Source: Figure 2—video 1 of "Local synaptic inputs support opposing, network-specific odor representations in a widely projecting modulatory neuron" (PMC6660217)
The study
The authors use two-photon calcium imaging, electron microscopy and modelling in adult Drosophila to ask how the CSDns, a pair of serotonergic neurons that innervate the antennal lobe and the lateral horn, respond to odors in each region.

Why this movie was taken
It shows CSDn neurites in the lateral horn of a living female fly during an odor trial. The CSDn expresses the calcium sensor GCaMP6s through a Gal4 driver (exact driver line not given for this movie). Left: basal GCaMP6s fluorescence (grey). Right: the ΔF/F of the same field, the change from the first 2 s of the trial; colour bar -0.2 (blue, decrease) to 0.5 (red, increase). In the methods, each volume of 6–8 planes, 5–6 µm apart, is averaged into one image, and odor is given for 1 s after the first 2 s of the trial. The odor is not named and no odor marker is described; it is unsure whether the printed clock (0.9 to 9.9 s) counts from trial start. Scale bar 20 µm.

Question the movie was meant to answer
Does calcium in CSDn neurites in the lateral horn change during an odor trial, and if so in which direction, where and when?

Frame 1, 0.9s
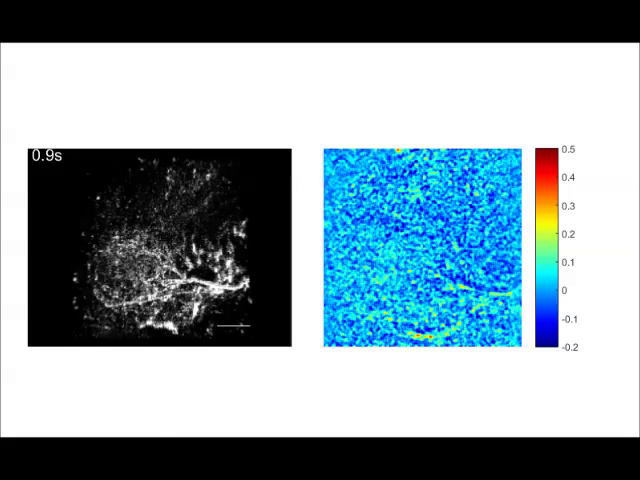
The CSDn is a widely projecting serotonergic neuron, one of a pair, whose arbors reach several olfactory regions. Here its neurites enter the lateral horn as a thick trunk, then split into branches, one running long and curved beneath a rounded field of fine, punctate processes. These fine processes are probably where most synapses lie; other work placed both a dendritic marker and a serotonin transporter marker on CSDn neurites in the lateral horn [PMC5030083], so local calcium can reflect local synaptic drive as well as activity arriving from elsewhere in the cell. The lateral horn receives odor information from antennal lobe projection neurons and supports innate odor behavior. Whole-cell recordings found that most odors inhibit the CSDn, without settling where in the brain that inhibition arises [PMC5030083], so the test is whether its lateral horn branches follow that inhibition or respond in their own way.

For now the arbor appears to be at rest. GCaMP6s ΔF/F is a fine mottle around zero, with no coherent rise or fall across the arbor. The thin positive streaks along the trunk and the strip at the lower border follow bright edges, so slight brain movement could explain them better than calcium entry. If the clock counts from trial start, this is before odor.

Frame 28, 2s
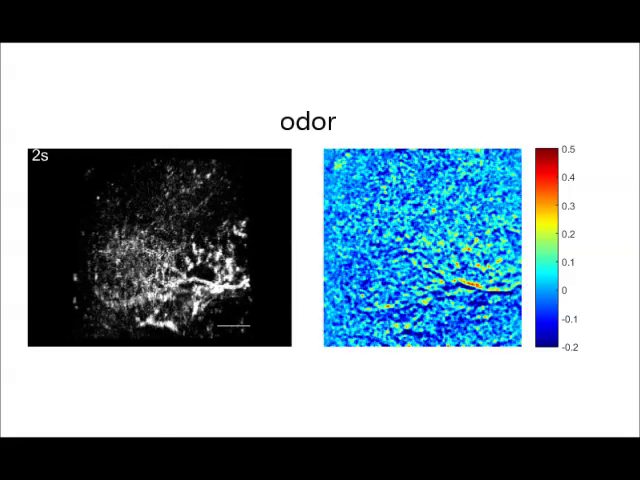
The CSDn arbor shows no calcium event through the rest of the baseline, and the odor is only now switched on. The odor label appears at 2 s, matching the protocol, so the clock most likely counts from trial start and the earlier frame was indeed before odor. The early streaks along the trunk are gone by about 1.3 s. Regional GCaMP6s ΔF/F stays within about 0.03 of zero, with only a slow slip to slightly negative values in the rounded field and along the long curved branch.

The brain itself is drifting slowly, a few tenths of a micrometer over this second. The long curved branch has been blurring since early in the baseline, and rises lying directly beside falls have already returned along the trunk by 1.9 s, before the label. The slip in the curved branch therefore probably reflects tissue leaving the sampled plane rather than inhibition, and this drift cannot be a reaction to the odor. A true response should also lag: odor must reach the antenna, pass through receptor and projection neurons, and then GCaMP6s takes time to brighten. The direction of the odor response remains open.

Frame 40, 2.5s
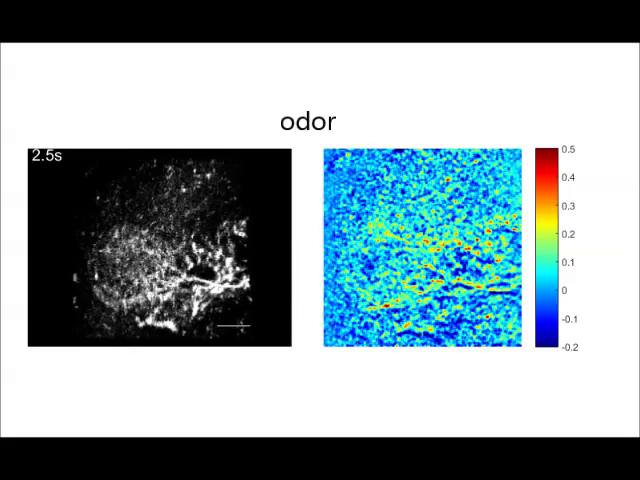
Calcium probably begins to rise in the CSDn's lateral horn neurites during the first half second of odor. At 2.4 s GCaMP6s ΔF/F is still close to zero in most of the arbor, with paired rises and falls along the trunk as expected from a slightly displaced brain. At 2.5 s it shifts upward quite abruptly, averaging about 0.08 along the upper rounded field and 0.05-0.06 in the curved branch and the branches above the trunk, with scattered spots reaching 0.3-0.4. Some gaps between branches fall, so movement remains part of the signal, but it explains less well a net gain across so many fine processes.

The latency is less certain than the direction. The fluorescence image of the same neurites brightens from about 2.1 s, close to half a second before the ΔF/F image, so the two displays are not in step and the response could follow the odor label almost at once or by half a second. Excitatory input from projection neurons onto local CSDn branches is one likely source, though spread from elsewhere in the cell is possible. The rise must persist to be convincing.

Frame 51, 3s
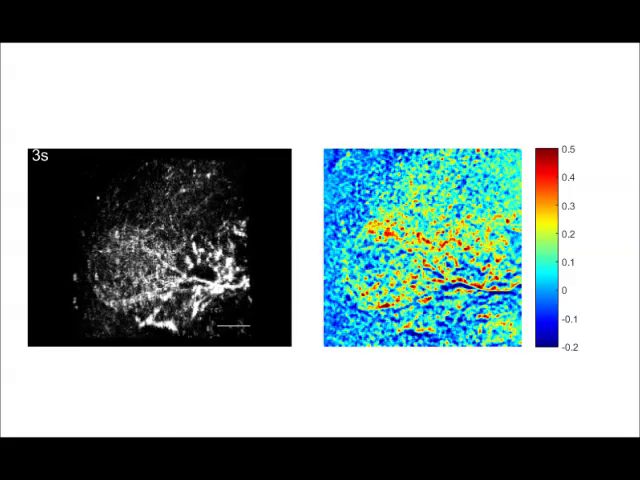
The CSDn's lateral horn neurites are now more convincingly excited: calcium keeps building through the odor second instead of reverting as a passing shift would. By 2.7 s GCaMP6s ΔF/F has risen along the upper part of the rounded field of fine processes and near its lower curved branch. By 3 s the upper field averages about 0.17 and joins into a band with the neighboring branches, near 0.14, with spots at 0.3-0.5. The center of the rounded field and the sparse processes above it each reach only about 0.09, so drive or sensor signal is uneven.

The fine processes climb faster than the branches above the trunk: at 2.7 s the upper field is near 0.13 while the branches are near 0.07. Input arriving first on the fine processes would do this, but thin neurites can also fill with calcium faster because they have more membrane per volume. Neither fits easily with a wave entering from the trunk, though local and cell-wide drive cannot be separated. Continued projection neuron input is probable. The trunk's paired edges sharpen, yet the arbor shifts no further, so displacement does not explain the broad gain. The ΔF/F display is still climbing when the odor label disappears at 3 s.

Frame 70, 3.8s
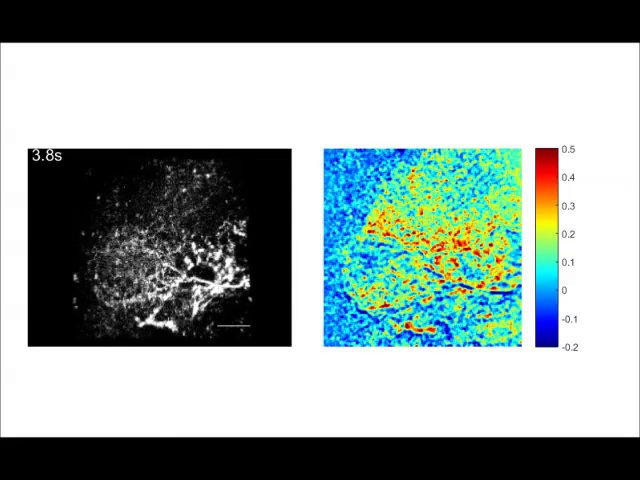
Calcium in the CSDn's lateral horn neurites approaches its maximum. GCaMP6s ΔF/F along the upper rounded field levels off near 0.20 by about 3.4 s, while the branches above the trunk catch up, from about 0.14 to 0.19, with more spots at 0.4-0.5. The sparse upper processes settle near 0.11. The rounded field's interior is also raised, but only to about 0.09, roughly half the value at its upper edge, so the uneven response persists. No region of the arbor shows inhibition.

Whether excitation outlasts the odor is unclear. In the ΔF/F display the rise continues about half a second past the label, as lingering odor, continued projection neuron firing or slow GCaMP6s could cause. The fluorescence image, which runs ahead of it, already dims in the upper field after about 3 s, so calcium may have peaked near the end of the pulse.

The trunk's paired edges shrink while the broad gain grows, which argues against sideways displacement as its source. However, the curved branch thins and an oblique process toward the strip at the lower border comes into view, so the sampled depth is probably changing. The strip's own rise, to about 0.1, is therefore doubtful as calcium.

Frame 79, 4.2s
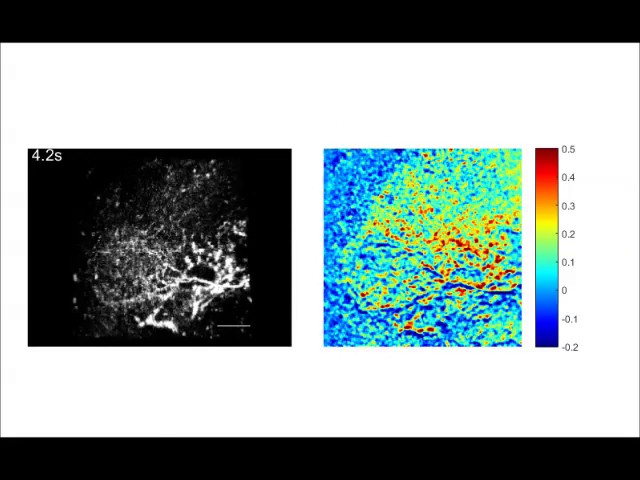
The CSDn's lateral horn neurites begin to diverge: calcium is past its peak in the upper rounded field of fine processes, while the branches above the trunk hold a plateau. GCaMP6s ΔF/F along the upper field drops from about 0.20 to 0.16 and its edge loosens into scattered spots, whereas the branches stay near 0.19 and the sparse upper processes near 0.11. A plateau is expected when calcium entry roughly matches removal by pumps and exchangers, or when input has already fallen and slow GCaMP6s unbinding masks it. The fine processes may leave it first because they clear calcium faster, or because their input ended sooner.

The long curved branch falls further, to about 0.06, and looks thinner in the fluorescence image, so its loss is at least partly tissue leaving the sampled depth. The paired rises and falls along the trunk sharpen again from 3.9 s, yet the branches change little as they do, which supports a calcium origin for the branch signal. The rounded field's interior keeps a small net gain near 0.08, so the dark patches scattered within it do not amount to inhibition.

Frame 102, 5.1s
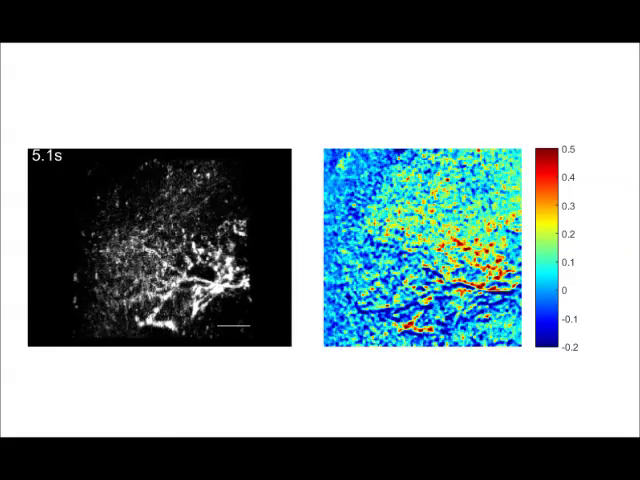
Calcium in most of the CSDn's lateral horn neurites is now falling, so removal by pumps and exchangers probably outpaces entry. GCaMP6s ΔF/F declines steadily but unevenly: by 5.1 s the upper edge of the rounded field is down to about 0.10, half its peak, the sparse processes above fall from about 0.12 to 0.09, and the branches above the trunk lose least, from about 0.19 to 0.15, still holding spots at 0.4-0.5.

Thin neurites may clear calcium faster because they have more membrane per volume, and longer-lasting local input to the branches is another option. Depth is a third. The long curved branch has dropped to about zero and is fainter in the fluorescence image, while the oblique process toward the lower strip stands out more, as if the tissue had moved along the imaging axis. Such a shift would lower the rounded field and could prop up the branches, so it may exaggerate the difference between them. The interior of the rounded field sinks to near zero without going clearly below it, so there is no sign of inhibition yet.

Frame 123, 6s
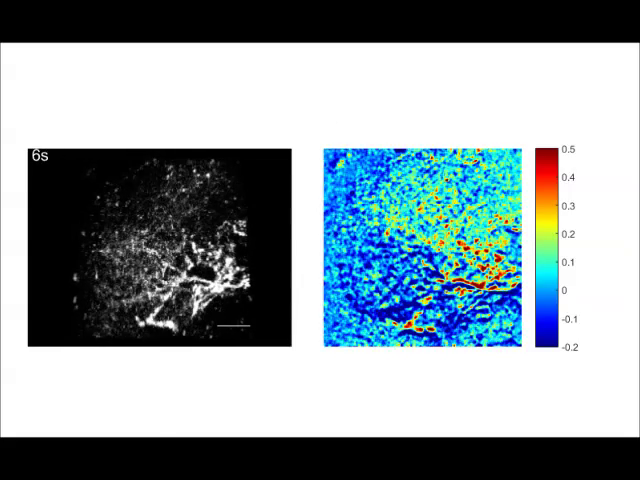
The CSDn's response is splitting by region: raised calcium persists in the lateral horn branches above the trunk, while the center and lower part of the rounded field sink below their starting level. The branches average about 0.12, with spots at 0.4-0.5. The upper edge of the rounded field keeps fading but is still positive, near 0.05, as are the sparse processes above it. The field's center crosses zero at about 5.4 s and reaches only about -0.03 by 6 s; the long curved branch goes further, to about -0.08.

Delayed inhibition, perhaps from GABAergic projection neurons known to inhibit the lateral horn [PMC5413558], or reduced resting calcium entry after excitation could produce such an undershoot. However, the brain has shifted further, by about half a micrometer from baseline at 5.6 s, the trunk's paired edges sharpen, and the deepest fall follows the curved branch, which is still disappearing from the fluorescence image. Loss of this tissue from the sampled depth is at least as likely. Bleaching alone should not spare the processes above. Excitation is therefore fading unevenly, and a true inhibitory phase is not established.

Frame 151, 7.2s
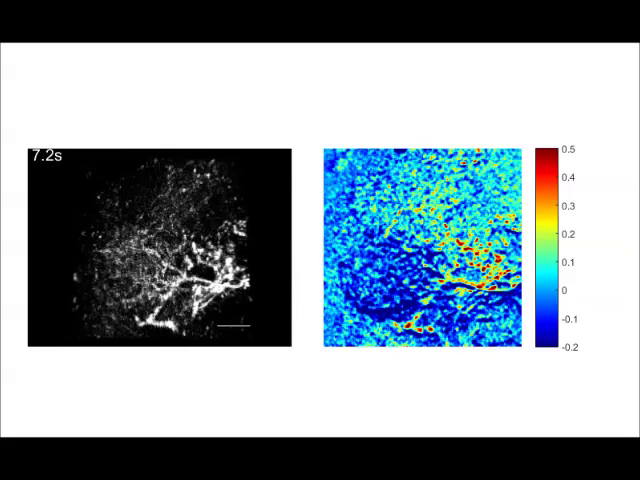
Calcium in the CSDn's lateral horn neurites keeps declining, but the branches above the trunk retain part of their excitation four seconds after the odor label disappeared. Their GCaMP6s ΔF/F falls from about 0.12 to 0.09, just under half its peak, with spots at 0.4-0.5 left as fragments; the sparse upper processes hold about 0.05, and the upper edge of the rounded field returns to baseline. Slow sensor decay contributes, but lingering input or slower calcium clearance in the branches could also help.

The center of the rounded field moves below baseline, its scattered falls merging into a more continuous drop that averages about -0.07, and the curved branch reaches about -0.13. The arbor's sideways position barely changes over this second while the drop deepens, so sideways displacement explains it less well than at 6 s. Reduced resting calcium or late inhibition is possible, yet fine processes could also slip between the widely spaced imaging planes. The strongest fall still follows the curved branch, so an inhibitory phase remains unproven.

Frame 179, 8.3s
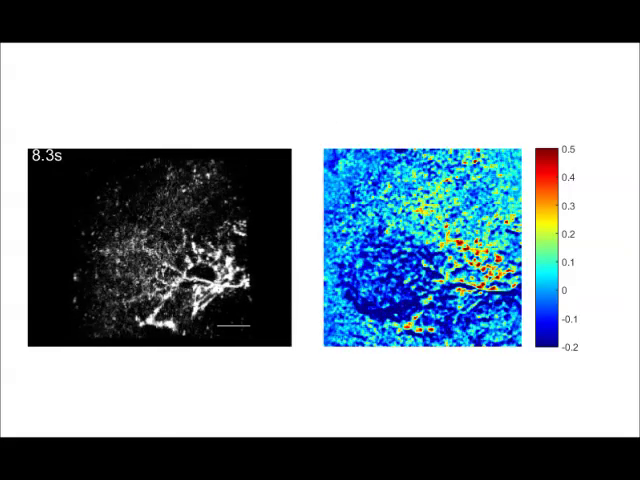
The decline of calcium in the CSDn's lateral horn branches has stalled, leaving a split between raised and lowered regions five seconds after the odor label disappeared. The branches above the trunk stay near 0.09 with only small fluctuations, still with GCaMP6s spots at 0.4-0.5, and the sparse upper processes keep a weak gain near 0.04. Sensor decay alone should have shrunk these further, so continued input, slow calcium clearance or a lasting change in brain position probably contributes.

The upper edge of the rounded field sits at baseline. Its center stays below, near -0.08, and by 8.3 s this drop is somewhat more uniform, still deepest along the curved branch. The trunk's positive edge thins at the same moment, but the fall beside it remains. Late inhibition confined to this part of the field is possible, yet a slight tilt or depth shift could also dim one region while brightening another. The late pattern is therefore weaker evidence about calcium than the early, growing rise.

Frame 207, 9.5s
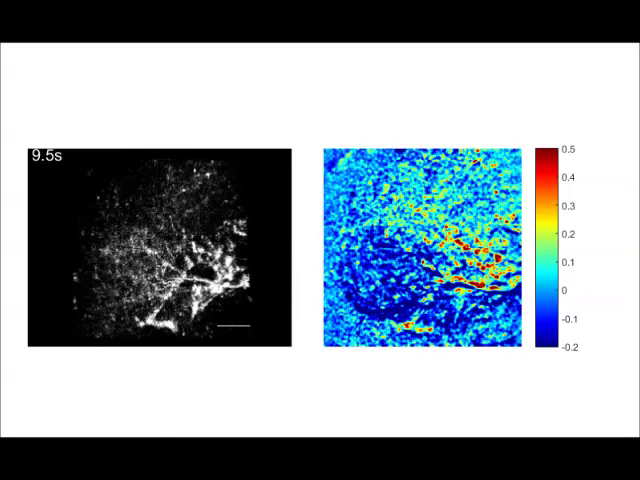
The CSDn's lateral horn neurites show no clear further recovery or new calcium response, so the regional split persists more than six seconds after the odor label disappeared. GCaMP6s spots at 0.4-0.5 remain in the branches above the trunk, the sparse upper processes stay weakly positive, the upper edge of the rounded field stays near baseline, and its center and the curved branch stay below.

The trunk's positive edge thickens slightly from 8.5 s and keeps its adjoining fall. By 9.5 s the trunk and neighboring branches also look smeared in the fluorescence image, so renewed displacement explains this better than calcium entry. A lasting shift could therefore help maintain the late plateau, although slow clearance or continued input is not excluded.

Across the trial, the best-supported response is excitation: a broad rise beginning within about half a second of odor onset, a peak around or shortly after the end of the pulse, then uneven decline. This differs from the inhibition of CSDn neurites reported in the antennal lobe, but one trial cannot establish its source or a late inhibitory phase.

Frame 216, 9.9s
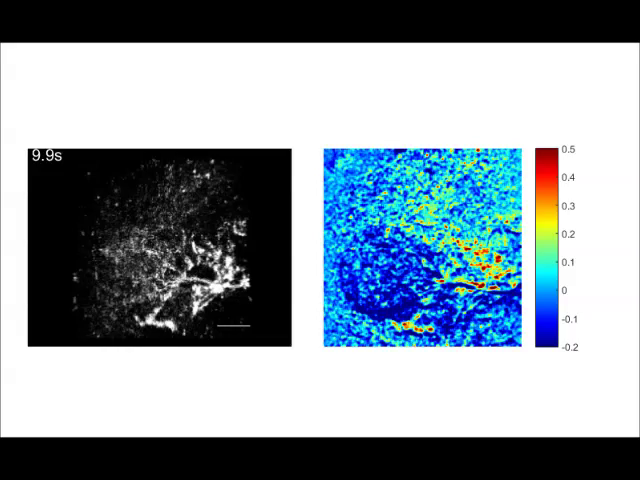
The CSDn's lateral horn neurites end the trial without returning to their starting state and without any new calcium event. The branches above the trunk still average about 0.08 and hold GCaMP6s spots at 0.4-0.5 nearly seven seconds after the odor label disappeared, but the cluster becomes a little sparser by 9.9 s. This could be slow residual decay, though it is scarcely larger than earlier fluctuations.

The trunk's positive edge thins over the same interval as the small displacement at 9.5 s partly relaxes, and the loss of branch signal may share that cause. The center of the rounded field and the curved branch stay below baseline despite this, near -0.08 and -0.15, as expected from either a lasting depth shift or lowered calcium, while the field's upper edge is at its starting level. Recordings of full recovery and odor-free trials would be needed to separate these explanations.

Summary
The CSDn is a serotonergic neuron whose neurites enter the lateral horn as a trunk and divide into branches and fine processes. Its local calcium reflects synaptic input and activity arriving from elsewhere in the cell, and may influence serotonin release. The arbor shows no calcium event before odor (0.9 s to just before 2 s), although the brain already drifts slowly. The odor label is on from 2 to 3 s. GCaMP6s ΔF/F rises broadly at about 2.5 s, first in the rounded field of fine processes, then in the branches above the trunk; both reach about 0.2 by 3.4–3.8 s, probably through projection neuron excitation. The upper field falls to half its peak by 5.1 s, as expected if calcium removal exceeds entry. The branches fall to half only between 6 and 7 s and then hold near 0.09 to 9.9 s. The center of the rounded field crosses below baseline at about 5.4 s and settles near -0.08, while its upper edge only returns to baseline. The long curved branch fades and an oblique process toward the lower strip appears from about 3.8 s, so the sampled depth has probably changed, making late differences uncertain.

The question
Partly. Calcium probably increases in CSDn neurites during the odor trial, mainly in the upper rounded field and the branches above the trunk. This is opposite to the study's antennal lobe movie, where CSDn neurites dim during odor and recover by about 3.5 s. The frames from 2.5 to 5.1 s are the best evidence, because the upper-field rise grows and then fades while displacement persists. The timing is uncertain: the ΔF/F image trails the fluorescence image by roughly half a second, so the rise begins between odor onset and half a second later, and peaks between about 2.9 and 3.8 s. The paired edges along the trunk (from 1.9 s) are not reliable evidence of calcium. The lasting branch signal and the rounded-field drop (7.2 and 9.9 s) could be calcium or depth shift. One trial without an odor-free control cannot prove odor caused the rise, nor show its source.

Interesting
1. The branches above the trunk hold their gain while the upper rounded field fades (3.8 versus 5.1–9.9 s). CSDn compartments might differ in input or calcium clearance. Confidence is low to moderate, because depth shift could sustain the branches. Imaging with a calcium-insensitive red marker and denser planes, over longer trials, would test this.

2. The center of the rounded field sinks below baseline from about 5.4 s and stays there at 9.9 s. This could be delayed GABAergic inhibition or reduced resting calcium. Confidence is low, since the deepest fall follows the curved branch, which was already slipping from view before odor. Motion-corrected repeats, then GABA receptor blockade or CSDn-specific receptor knockdown, could separate these.

3. The fine processes reach half their peak about 0.2 s before the branches above the trunk (2.7 versus 2.9 s in ΔF/F, with the same order in fluorescence). Odor input may arrive on the fine processes first, or thin neurites may simply fill with calcium sooner. Confidence is low to moderate, as the gap is about one volume. Faster single-plane imaging, with projection neuron output to the lateral horn silenced, would test it.

